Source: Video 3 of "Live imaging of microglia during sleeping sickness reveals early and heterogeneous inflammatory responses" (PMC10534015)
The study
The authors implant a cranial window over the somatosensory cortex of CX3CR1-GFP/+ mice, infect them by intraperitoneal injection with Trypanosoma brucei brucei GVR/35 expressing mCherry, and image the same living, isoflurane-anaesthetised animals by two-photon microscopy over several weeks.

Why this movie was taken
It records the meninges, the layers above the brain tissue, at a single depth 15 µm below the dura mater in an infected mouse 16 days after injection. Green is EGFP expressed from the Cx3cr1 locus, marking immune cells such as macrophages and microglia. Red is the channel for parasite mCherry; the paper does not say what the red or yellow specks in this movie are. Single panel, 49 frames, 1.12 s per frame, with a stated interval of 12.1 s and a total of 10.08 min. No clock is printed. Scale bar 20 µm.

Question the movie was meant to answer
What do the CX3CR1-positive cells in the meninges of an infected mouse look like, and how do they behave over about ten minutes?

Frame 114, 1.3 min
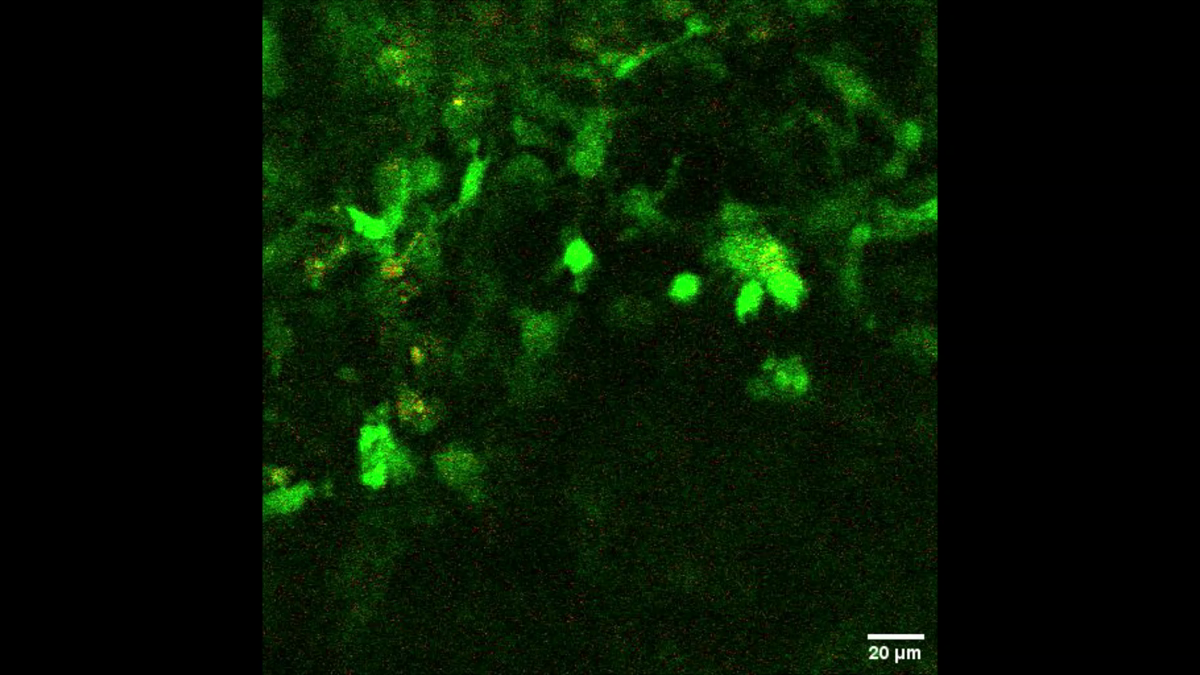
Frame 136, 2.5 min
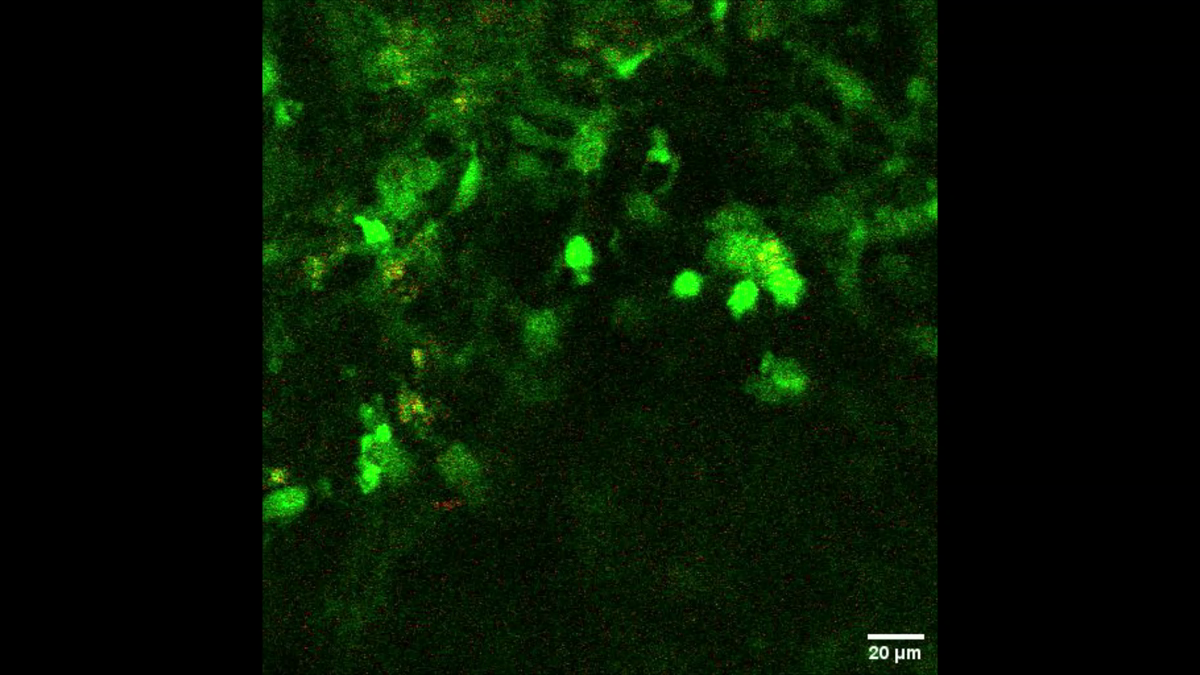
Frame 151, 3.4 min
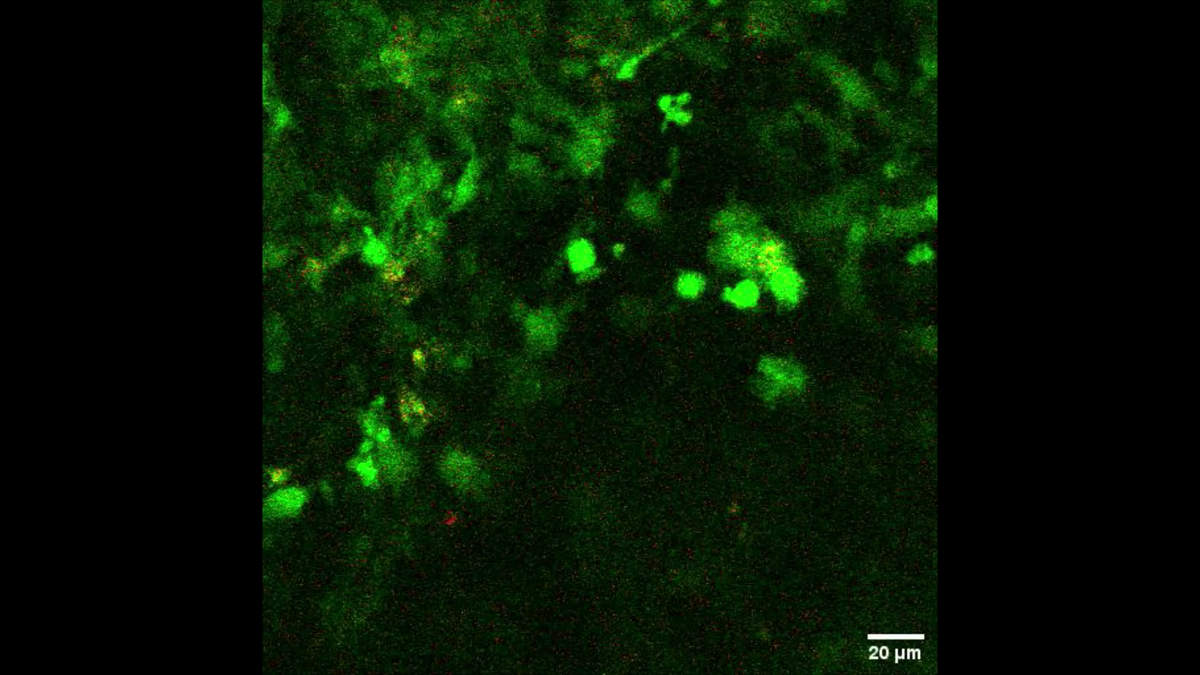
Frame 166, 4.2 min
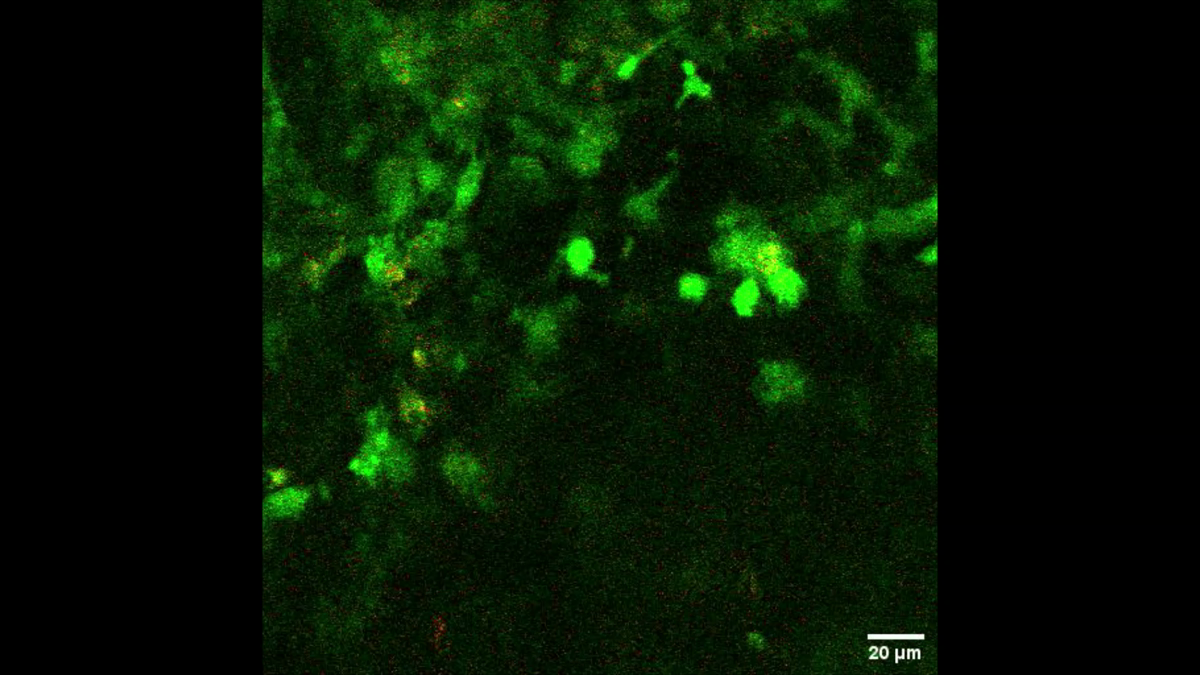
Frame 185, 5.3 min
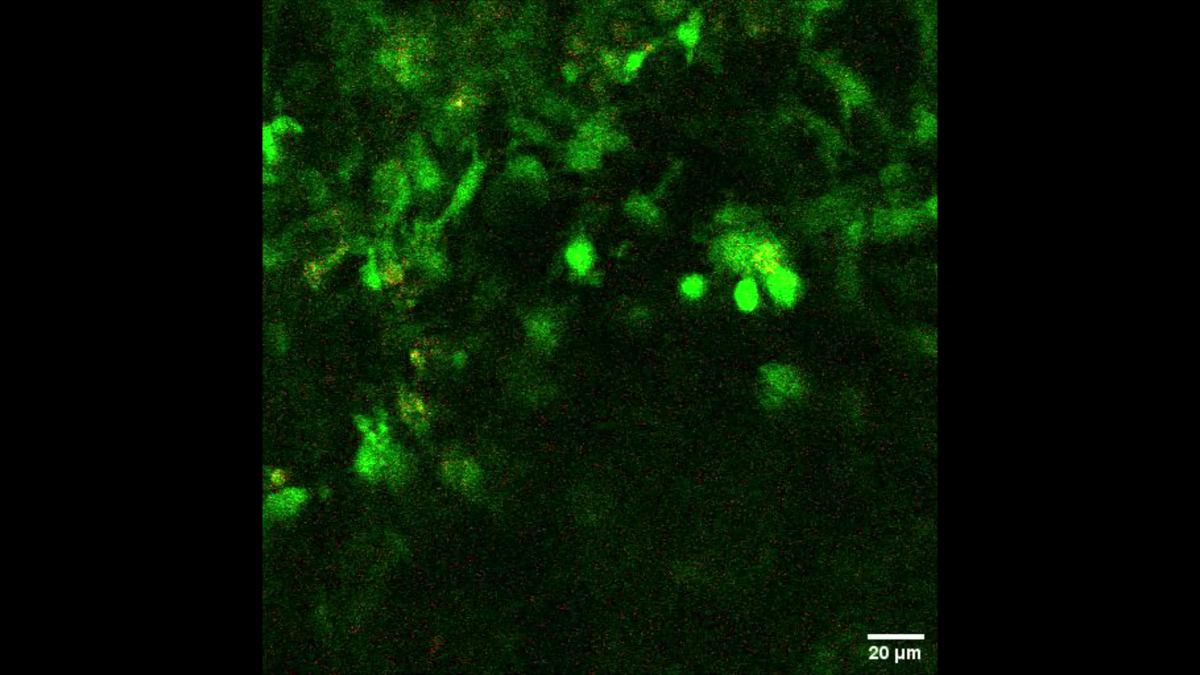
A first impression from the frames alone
The fastest EGFP-positive cell takes a nearly straight path along a cell-poor area, so it may be crawling inside or along a vessel. Seen: a bright body emerges beside the star-shaped cell, then travels about 50-55 µm from about 2.0 to 5.3 min with little sideways wander. It passes along the edge of an EGFP-poor area flanked by elongated cells and stays bright through several front-splitting episodes. Known: CX3CR1-high non-classical monocytes patrol vessel lumens by crawling at a similar order of speed. Inference: this may be an intravascular or perivascular patrolling monocyte rather than a cell in meningeal stroma, and its emergence could be passage out of another plane or across a vessel wall. The notes do not consider the intravascular reading. No vessel label is present, so a fibre-guided tissue leukocyte fits equally well.

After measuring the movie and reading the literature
Fast immune cell crosses meninges; vessel unproven
In the brain's covering layers of one mouse with sleeping sickness, one green immune cell crawls about 50 µm in three minutes along a cell-poor gap, but nothing in this movie can show whether it is inside a blood vessel, on its outer wall or in ordinary tissue.

The movement is real, but the compartment cannot be told. Only a vessel label could decide it, and none was used. My substitute, a search for blood-flow streaks, proved too weak: the gap gave 0 events, but when the Video 4 dark-band signal was rescaled and injected here, the detector recovered only 2 events, and none at half brightness. I therefore do not use the absence of streaks as evidence.

Seen: after collapsing repeated frames to 49 images, one bright EGFP-positive body separates from beside a star-shaped cell at about 2.1 min and crawls to the top of the field. Over the cleanly tracked 3.15 min, path is 51.6 µm, net 46.8 µm, mean speed 16.4 µm/min and straightness 0.91, with a bow of up to 6.8 µm. It is the fastest of 46 tracks, modestly: peak five-step speed 19.0 against 14.5 µm/min. It is not unique: 7 of 46 tracks exceed 8 µm/min, and 4 of the other 6 have straightness above 0.8. Drift is far too small to explain the path. Signal and footprint rise gradually while the star cell persists; I infer entry from another depth.

For an extravascular position: the cell is 12-16 µm long, 8-10.6 µm wide and multilobed, so no capillary shapes it. A process of a tissue cell projects into the gap, and the moving cell overlaps it. Against: that process did not measurably shift, so contact is unproven, and several straight tracks, including this one, lie in EGFP-poor surroundings, as they would near vessels or in fluid-filled spaces. Authors' images show vessels as dark bands.

Speed does not discriminate. Patrolling monocytes crawl at about 9-17 µm/min in venules; extravascular T cells in the dura of similarly infected mice average 11.6 µm/min, without evident preference for vessels.

The paper titles this movie 'Immune cells patrolling inside the meninges' and cites it for a rise in CX3CR1-positive cells. Figures 4-7 plot no meningeal-cell speed, track or vessel position.

My estimate for this single cell is about 70 % extravascular, including perivascular, and 20 % luminal; the rest is unassigned. Cell type, guidance and how it emerged are untested. What remains new is one speed and one path, so interest is low. Intravenous dextran with collagen second-harmonic signal in fast stacks would settle it.

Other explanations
Luminal patrolling monocyte in a wide vessel, about 20 %. For: the speed fits published microvessel values (about 9-17 µm/min), the path is straight in a cell-poor gap, and Fig 6A and Video 4 show that vessels appear as dark bands. Against: the gap would have to be roughly 40 µm wide, tissue-cell processes cross the path in projection, and no tubular wall is visible. Straightness 0.91 exceeds about 0.5-0.6 in venules, but those tracks are longer, so this is weak. Absence of flow streaks is uninformative.
Perivascular crawling on an outer wall, about 25 %, counted within the 70 %. It cannot be separated from stromal migration.
Diapedesis at emergence, about 5 %. A dim-to-bright rise is seen, but no wall is; entry from another depth gives the same signal.
Budding from the star cell, under 5 %: its body and process persist.
Drift, duplicated frames or tracking error, under 1 %.

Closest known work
Nearest: PMC4400075 (opened, passages). Same parasite strain (GVR35) and meninges; T cells in infected dura average 11.6 µm/min; motile cells there show no evident preference for vessels; one T cell in an uninfected mouse ran 28 µm along a vessel then left it. Differs: CD2/CD11c reporters, with blood and collagen signals. Left as new: one CX3CR1-EGFP cell's speed and path, with no compartment assigned.
PMC5742122 (opened, passages): patrolling monocytes, 9-36 µm/min, confinement 0.2-0.63; proven intravascular, other organs.
PMC8485030 (opened, passages): review of crawling modes; calls straightness less informative.
PMC5332504 (opened, passages): CX3CR1-GFP monocytes crawl inside spinal cord vessels in EAE; closest support for the luminal reading; homozygous mice, different disease.
PMC3567047 (opened, passages): GFP-positive non-neuronal cells in meninges, CSF and vessels, located with dyes.
PMC10511632 (opened, passages): leptomeningeal landmarks; T cells crawl on the pia.

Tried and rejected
Flow-streak test: withdrawn as evidence after the injection control recovered 2 events at full and 0 at half brightness. In Video 4 itself only one of three dark boxes was clearly streaky (7 of 12 horizontal; the others 2 of 13 and 1 of 3). Relaxed thresholds gave 4-16 events in the gap, similar to a lower dark control (4-19), so noise.
Process-deformation test: no measurable shift, so no proof of contact.
My earlier statement that motility is not tied to the gap was too strong: several straight tracks lie in EGFP-poor surroundings.
Low-threshold red counts were equal everywhere; first Video 4 control was contaminated by title text and redone. EGFP background does not mark a lumen: corridor 23, gap 25.5, lower dark area 23. A bright body left near the same top-edge site earlier, but about 11-14 µm to the right; two passages prove no shared route.

